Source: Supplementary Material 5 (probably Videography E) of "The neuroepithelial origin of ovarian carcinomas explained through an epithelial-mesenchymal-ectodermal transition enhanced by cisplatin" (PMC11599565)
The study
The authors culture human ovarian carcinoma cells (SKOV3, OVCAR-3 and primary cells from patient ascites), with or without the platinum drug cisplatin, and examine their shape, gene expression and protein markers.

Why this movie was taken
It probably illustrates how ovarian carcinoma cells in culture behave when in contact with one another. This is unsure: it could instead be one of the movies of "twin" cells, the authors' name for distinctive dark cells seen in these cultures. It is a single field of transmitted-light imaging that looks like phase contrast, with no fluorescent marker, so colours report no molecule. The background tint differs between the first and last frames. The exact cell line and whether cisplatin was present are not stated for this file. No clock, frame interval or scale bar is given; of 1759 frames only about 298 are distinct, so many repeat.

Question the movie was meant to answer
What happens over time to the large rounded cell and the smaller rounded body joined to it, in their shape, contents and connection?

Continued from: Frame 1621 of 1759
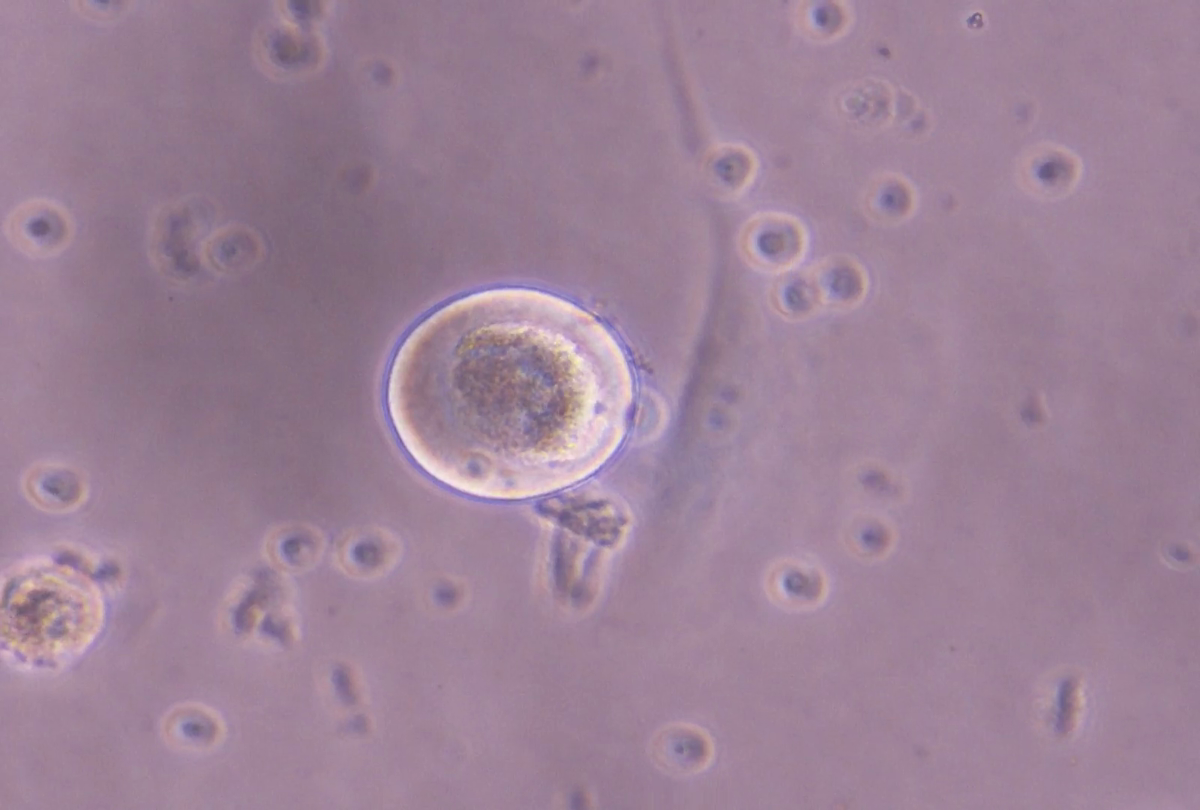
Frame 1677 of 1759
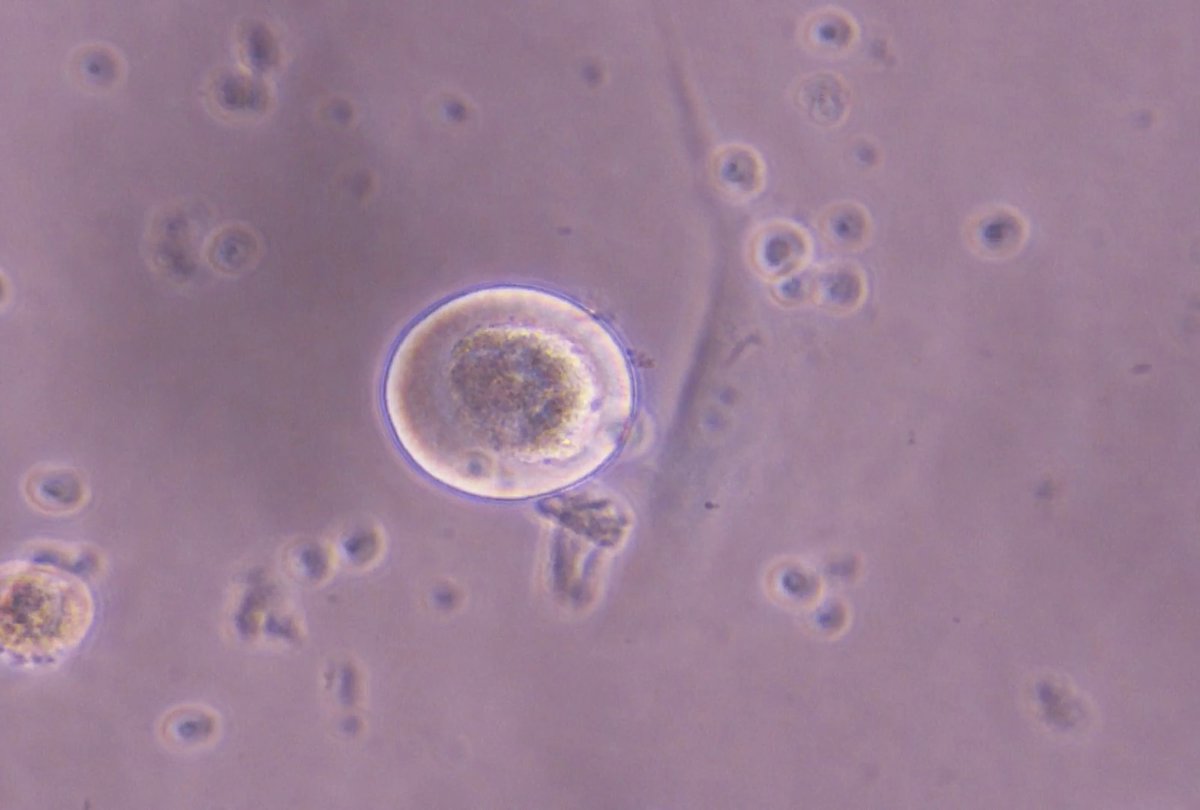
The merged body keeps its oval outline, but its contents draw together: the granular mass loses its bean shape and becomes a more compact oval, and the clear rim facing the spread cell widens. Continued organelle gathering fits, though slow rotation could contribute. There is no sign of renewed division, and the body's origin remains unresolved. The small round body at its margin slips under or over the edge again, ending as a faint, thin crescent without lastingly denting the dome, consistent with continued loose sliding.

The granular neighbour has lost its veil. Its margin draws back from the open substrate and becomes smoother and brighter, with a row of small beads along one side, probably blebs or retraction remnants, so it is rounding up.

Contact among the free bodies increases. The larger body beside the adherent pair returns and ends up overlapping the nearer member, so its earlier backing off was temporary. A fourth body drifts in beside them, and two bodies on the open substrate close together late in the interval. Flow toward stickier or settled bodies could explain this, though crawling remains possible.

A thin, flexible fragment travels much farther than the round bodies, passing the pair before stopping and turning over the thin spread cell. It is probably debris carried by flow and snagged on the cell surface.

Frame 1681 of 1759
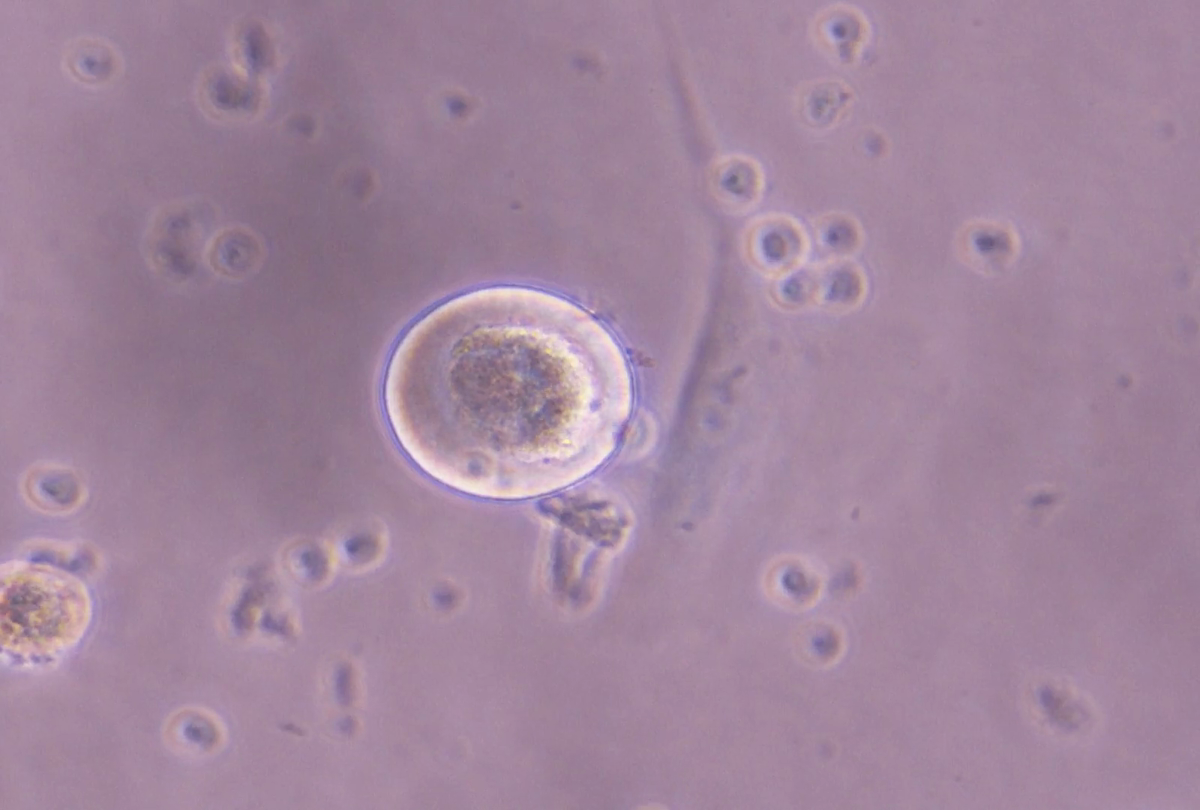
The merged body stays at mechanical rest over this very short interval: its outline, compact granular mass and marginal inclusion all hold, so its origin remains unresolved. The small round body at its margin re-emerges from a faint sliver to a clearer, wider crescent without denting the dome, another reversal that fits loose sliding or tilting rather than engulfment.

The fourth body beside the adherent pair moves closer, so the four now form a compact cluster. The other three barely move, probably held by adhesion, but drift or jostling could explain the newcomer's approach and no firm attachment is shown. Elsewhere, a free body moves away from two neighbours, so contacts are not increasing everywhere.

The thin fragment slides farther along the spread cell and comes to lie across the upper of its two dark spots, so my suggestion that it had snagged was premature; it is at most loosely held. The spread cell itself stays flat and in place.

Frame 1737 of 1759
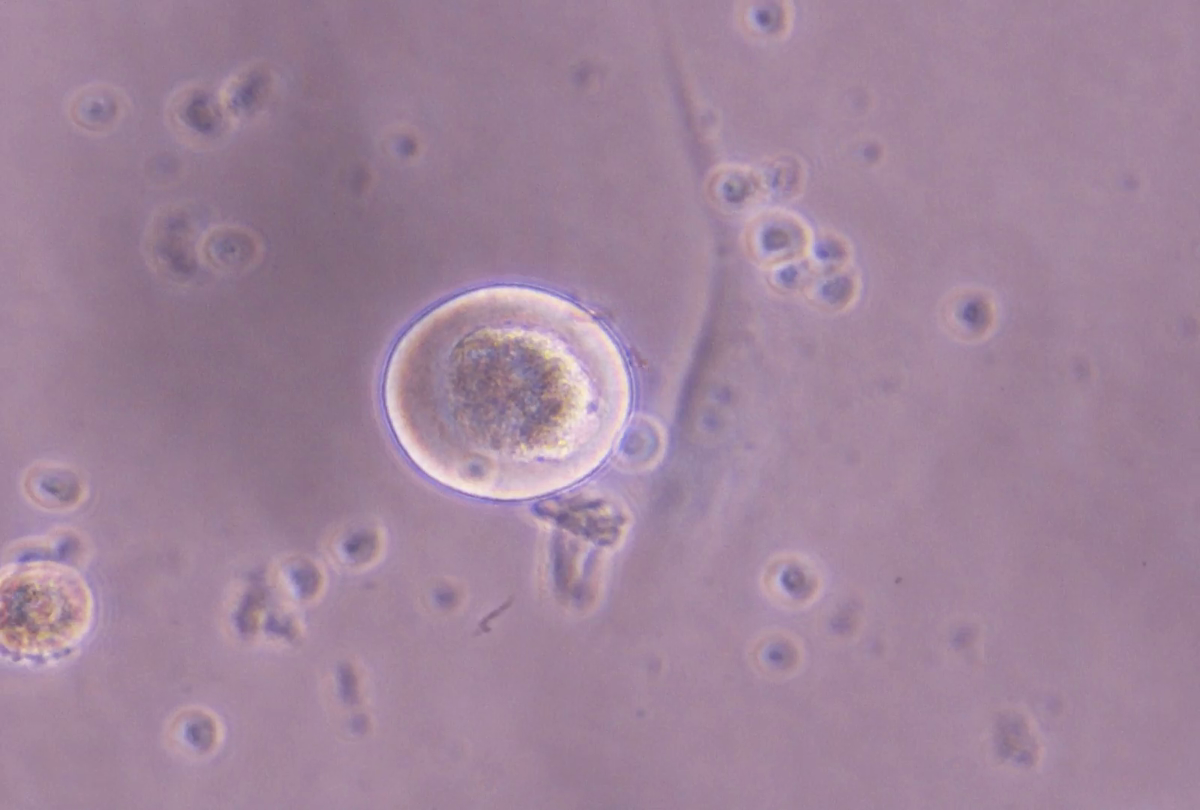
The merged body's outline stays at mechanical rest, while its granular mass draws in slightly further on the side facing the spread cell and holds a compact oval shape inside a wider clear rim. The gathering of contents is therefore slow and still under way, but nothing bears on whether fusion, reversed division or engulfment produced the body. The small round body at its margin now slides out almost completely by mid-interval, then shifts along the edge toward the tapered clump as a nearly whole, intact ring. It leaves no dent or visible tether, the clearest evidence yet that it was only overlapping the dome.

Contacts grow over the spread cell. A pale, speckled body travels steadily to the one on the cell's process and touches it late, changing between round, angular and compact on the way; crawling is plausible, though tumbling in flow could look similar. The cluster of four packs more tightly, perhaps through adhesion.

The thin fragment leaves the spread cell early, and a similar one later passes the tapered clump, probably carried by flow. Both dark spots remain after it goes, so they are more likely nucleoli than passing debris.

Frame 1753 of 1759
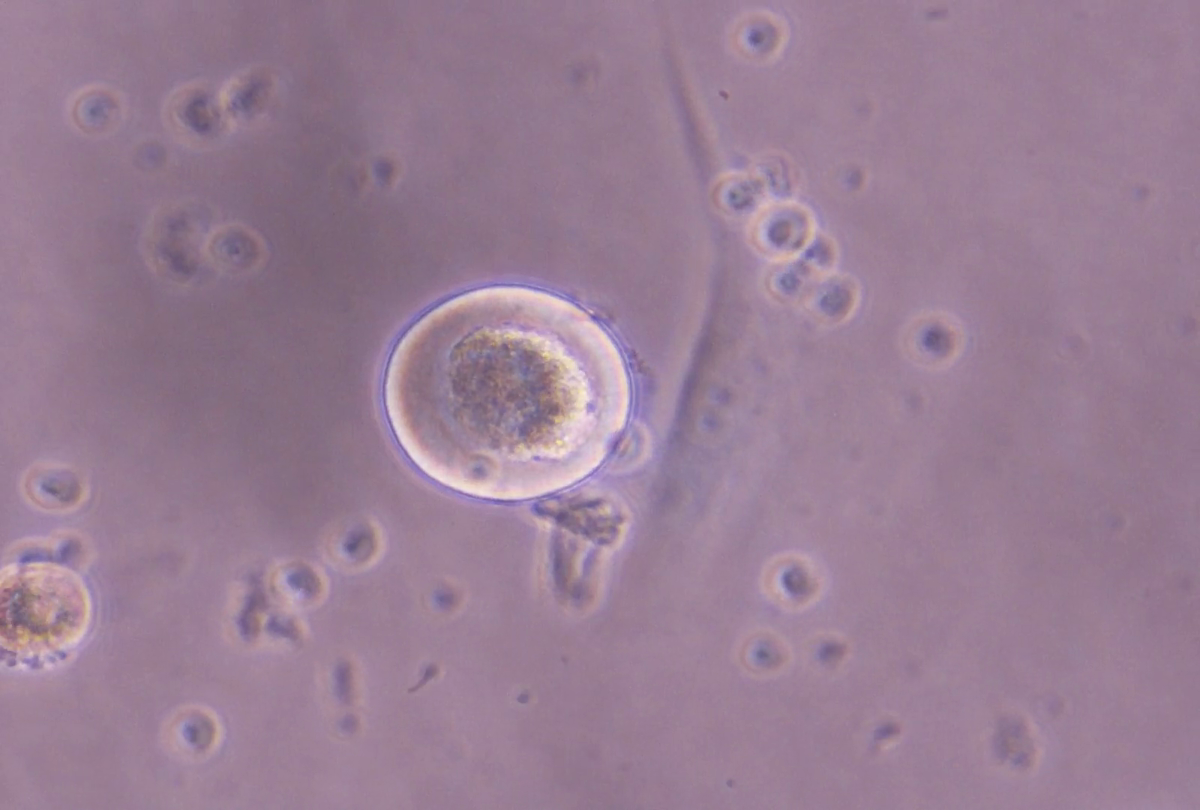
The merged body remains at mechanical rest. Its smooth oval outline, compact granular mass and marginal inclusion hold, with no neck or division furrow, so its origin as fusion, reversed division or engulfment stays unresolved. The small round body at its margin slips back early from a nearly whole ring to a narrow crescent, then mostly stays there, with a small spot showing at the edge. Its escape was therefore another swing of loose overlap, not a lasting departure.

Beside the thin spread cell, the largest member of the cluster of four shifts toward the two bodies on the cell's process and nearly bridges the groups into a chain of six. Weak adhesion or crawling could do this, but jostling is also possible.

Free bodies drift in a broadly shared direction and small fragments travel farthest, while the spread cell, tapered clump and several round bodies stay put. This fits weak flow past attached or settled material. The thin fragment bends and turns as it travels, probably passively.

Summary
A rounded body's shape reflects the balance of surface tension, internal pressure and adhesion, while cytoskeleton and membranes organise its contents. The file gives no real times, so I use frame numbers.

At frame 1, two smooth, granular bodies joined at an open neck, which held until about frame 61, when it was just under half the large body's breadth. It was about two-thirds by 237; the pair became egg-shaped by 417 and a smooth oval by 645. Cortical tension probably drove this, slowed by viscous contents and a stiff cortex. The outline then barely changed through 1753 and never became a circle: it stayed about 15% longer than broad.

The interior kept reorganising. The granular fields became continuous, showed a pale streak around 541–1102, and formed a sharper-edged bean by 1385. The mass then drew inward into a compact oval by 1753, widening the clear rim on the side facing the spread cell.

Around the merged body, the granular neighbour showed a veil that came and went before its margin drew back. The attached clump unfolded into a tethered, tapered remnant, and small round bodies drifted, met and partly clustered over the flat, spread cell.

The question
The movie answers this partly. It clearly shows the smaller body joining the larger in one outline: the connection widens rather than narrows (frames 61, 237 and 417), the small body's end flattens as it opens out, the last shoulder disappears by 645, and no neck or furrow returns by 1753. The granular contents join into one field and later compact (417, 1385 and 1753). Continuous contents are therefore likely, but no granule was tracked across, no nucleus or cell border was identified and the pair's origin was not filmed. Fusion of two cells, reversal of an incomplete division and engulfment remain possible. So does coalescence of two small cell clusters: early ovarian cancer spheroids merge this way (PMC8358442), and another movie from this study shows a smooth-edged body made of many cells around a cavity. A retracting bleb is less likely, given the small body's granular core. The movie cannot show any cisplatin effect.

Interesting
The granular core and clear rim become sharply separated long after the outline settles (frames 1165–1753). The core's edge facing the spread cell draws in by about a fifth between about 1440 and 1753, and a small inclusion there shifts inward too, so focus alone is unlikely. This could mean organelle clustering, a retained internal membrane, several cells around a cavity, swelling in a dying cell, or slow rotation. I am confident of the change, not of its cause. Membrane, mitochondrial, nuclear and viability dyes with confocal stacks would help distinguish these; differently labelled cytoplasms would test fusion.

The granular neighbour retracts its skirt and rounds by 237, later shows a veil (about 1003–1250) that disappears, returns by about 1429 and is nearly gone by 1617, and then draws back with small beads at its edge. Repeated lamellar protrusion or blebbing is possible; I am moderately sure, because focus affects visibility. Live actin and membrane labels, with Arp2/3 or myosin inhibition, could separate them.

Small round bodies gather over the thin spread cell, reaching a near-chain of six by 1753. They could be leukocytes crawling or sticking, or settled blood cells carried by flow. I am sure of the clustering, unsure of identity. CD45 and glycophorin A staining, plus tracking under controlled flow, would test this.

